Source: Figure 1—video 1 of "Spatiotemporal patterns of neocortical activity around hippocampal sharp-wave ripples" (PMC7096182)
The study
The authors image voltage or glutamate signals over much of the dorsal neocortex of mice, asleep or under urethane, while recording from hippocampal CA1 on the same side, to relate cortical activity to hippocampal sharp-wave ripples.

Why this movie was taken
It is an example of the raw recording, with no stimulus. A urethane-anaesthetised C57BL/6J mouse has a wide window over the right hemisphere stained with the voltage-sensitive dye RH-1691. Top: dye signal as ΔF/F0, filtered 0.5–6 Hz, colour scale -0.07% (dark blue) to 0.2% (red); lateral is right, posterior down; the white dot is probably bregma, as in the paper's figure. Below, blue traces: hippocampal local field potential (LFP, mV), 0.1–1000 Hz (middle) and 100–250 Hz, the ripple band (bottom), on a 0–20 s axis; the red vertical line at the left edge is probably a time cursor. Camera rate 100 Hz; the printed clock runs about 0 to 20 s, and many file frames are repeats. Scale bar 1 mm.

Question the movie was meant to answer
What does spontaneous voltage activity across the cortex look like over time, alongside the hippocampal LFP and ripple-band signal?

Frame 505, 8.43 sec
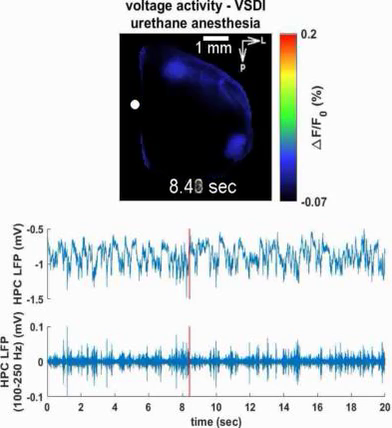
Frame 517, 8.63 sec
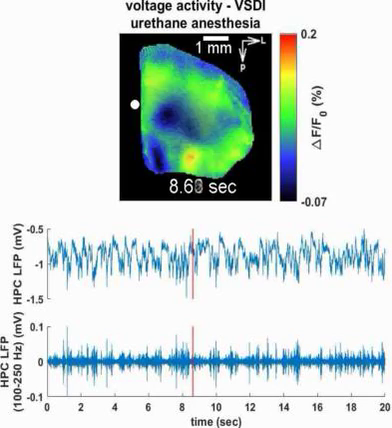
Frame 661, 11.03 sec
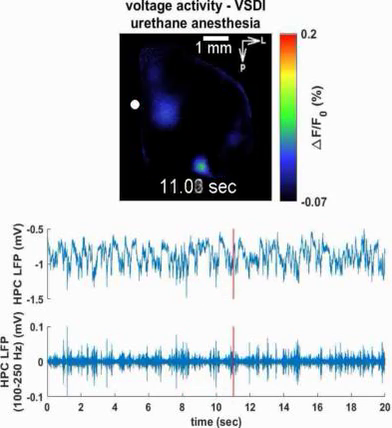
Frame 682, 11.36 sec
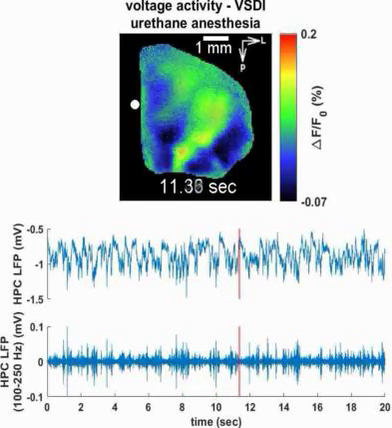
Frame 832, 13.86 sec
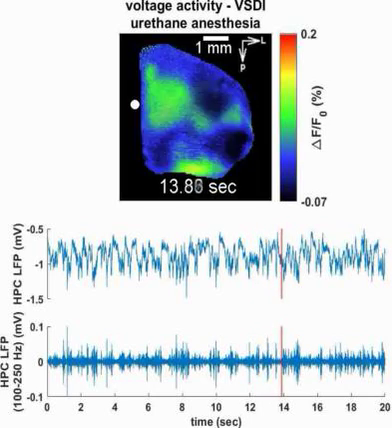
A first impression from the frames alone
Retrosplenial cortex active almost alone during ripple-rich periods, possibly distinct from its part in global up states. Frames: in four sampled moments a posteromedial strip or patch dominates while most anterior and lateral cortex is low: 8.06 s (midline strip), 10.86 s (posteromedial band), 13.16 s (strip beside silent visual cortex) and 14.86 s (small sharp patch with a weaker posterolateral partner). All lie in or near CA1 ripple-band bursts or clusters. Several retrosplenial peaks without large bursts (5.46, 10.63 s) look instead like the late part of broader waves. Known: hippocampal output can reach retrosplenial cortex through the subiculum. Inference: retrosplenial cortex may have two kinds of activation, one inherited from cortical waves and one isolated and hippocampus-linked. Averaging around ripples would mix them, which could explain the loose coupling seen here. Exceptions such as the broad, ripple-associated peak at 9.73 s mean this is only a candidate.

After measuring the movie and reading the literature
Retrosplenial bias tracks ripples; two kinds remain unproven
In one 20-second recording, retrosplenial activity that stands out from the rest of the cortex tends to fall in ripple-rich moments, as the paper's averages already show, but whether such events are a separate hippocampus-driven kind could not be shown and depends on where the cut-offs are placed.

First, what is missing: detected ripples, unfiltered signals, other animals and subicular silencing. None can be had from this movie, so no cause or separate pathway is tested. A rerun of the peak comparison also overturned my first, fully negative, conclusion.

The movie is 20 s from one urethane-anaesthetised mouse. At all four named moments retrosplenial cortex (RSC) is above baseline and somatomotor cortex below, though RSC is weak in two. Ripple envelope there averages 1.66 z, but the frames were hand-picked. All four adjoin broader activity within 100-350 ms.

The first reader's refutation test was to compare isolated and co-active RSC peaks. At one cut (somatomotor <0.02%) there is no difference: 11 vs 25 peaks, -0.12 z, p=0.68. Across 52 overlapping splits, however, 50 favour isolated peaks and 7 reach uncorrected p<0.05. The strongest are large RSC peaks against the rest of cortex: ripple z>0.5 in 6 of 9 isolated and 4 of 20 co-active peaks, p=0.003. The claimed refutation is therefore not met; the direction the reader expected is suggestive, and cut-off dependent.

A distinct class is not shown. Somatomotor level at RSC peaks has no second mode, the ripple maximum does not lead isolated peaks, and RSC and somatomotor signals relate to ripples additively, without significant interaction. In 14 mice, bundled ripples go with stronger somatomotor, auditory and visual activation and unchanged medial amplitude, which argues against RSC-only ripple-rich periods.

The simplest account is graded: ripples track how far RSC stands out from the rest (r=0.32), while somatomotor cortex is low during and after them. The mirror image is steadier: somatomotor peaks lacking RSC are ripple-poor in 15 of 15 splits, 11 with p<0.05. A ripple-triggered map made from this clip reproduces the published RSC focus, and all four average movies show the medial/posterior bias, three with a clear RSC focus.

The paper reports that average pattern, and ripple power rising around RSC but hardly around forelimb peaks. It also finds V1 peaks ripple-linked, which this clip does not show. Splitting RSC peaks by co-activation was not seen in what I opened. Nitzan et al. discuss separate cortical and subicular contributions to RSC.

Conclusion: partly real frames, a known pattern, and an unproven two-class idea that longer recordings could test.

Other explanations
1. Two separate classes, one hippocampus-linked (about 20%). For: 50 of 52 splits have the predicted sign, 7 of 52 p<0.05, strongest for large peaks against the rest of cortex; hand-picked frames p=0.003. Against: cut-off dependent (SM<0.02 gives -0.12, p=0.68); no second mode; no interaction; ripple maximum does not lead isolated peaks (median +100 ms in both groups, scattered). In 14 mice, bundled ripples go with stronger somatomotor, auditory and visual activation but unchanged medial amplitude, the opposite of ripple-rich periods being RSC-only.
2. Selection plus low SM around ripples as the whole explanation (about 10%). For: SM correlates about -0.23 with the envelope 100-150 ms earlier, so choosing dark anterior cortex selects ripple-rich times. Against: RSC keeps a beta of +0.34 with SM in the model.
3. Display, filtering or chance (about 5%). The 0.5-6 Hz filter and display floor make isolation relative; 20 s gives few independent events. Against: no duplicated kept frames, clock and cursor agree, published map reproduced.

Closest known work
Nearest: PMC7096182 (source; passages and main figures opened), same RSC-rich, somatomotor-poor pattern around ripples on average, and ripple power around regional peaks (Fig 3). Left as new: only splitting those peaks by co-activation, here one animal and 20 s.
PMC7181800 (Nitzan 2020, passages opened): subicular bursting cells carry ripples to granular RSC in awake mice; cortical packets and ripple drive discussed as separate contributions. No wide-field spread.
PMC9876570 (passages opened): awake; SVD of individual peri-ripple glutamate gives a global component and region-mixed ones. Splits ripple epochs, not RSC peaks.
PMC7007963 (passages opened): sleep; RSC active before ripples, ripples near the RSC up-to-down transition. One region only.
PMC4791429 (search listing only, not opened): ripples and default mode network.

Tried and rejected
My first conclusion, that isolated and co-active RSC peaks do not differ, is withdrawn: it rested on one cut-off (SM<0.02) that proved one of only 2 of 52 splits not favouring isolated peaks. Also tried: earlier sweep by SM or whole-cortex mean at four offsets, mostly null, a few p 0.03-0.05; frame-level classes, +0.11 to +0.52 z, p 0.09-0.35; posterior RSC alone +0.34, p=0.17, and trace extent instead of density, -0.05; omitting the two large ripple clusters, 0.03 vs 0.02 at the SM<0.02 cut. V1 and lateral peaks show no ripple relation here. First RSC seed map fell on the brain edge and was discarded. Searches for a wide-field paper on diverse cortical patterns around ripples found none beyond those listed.

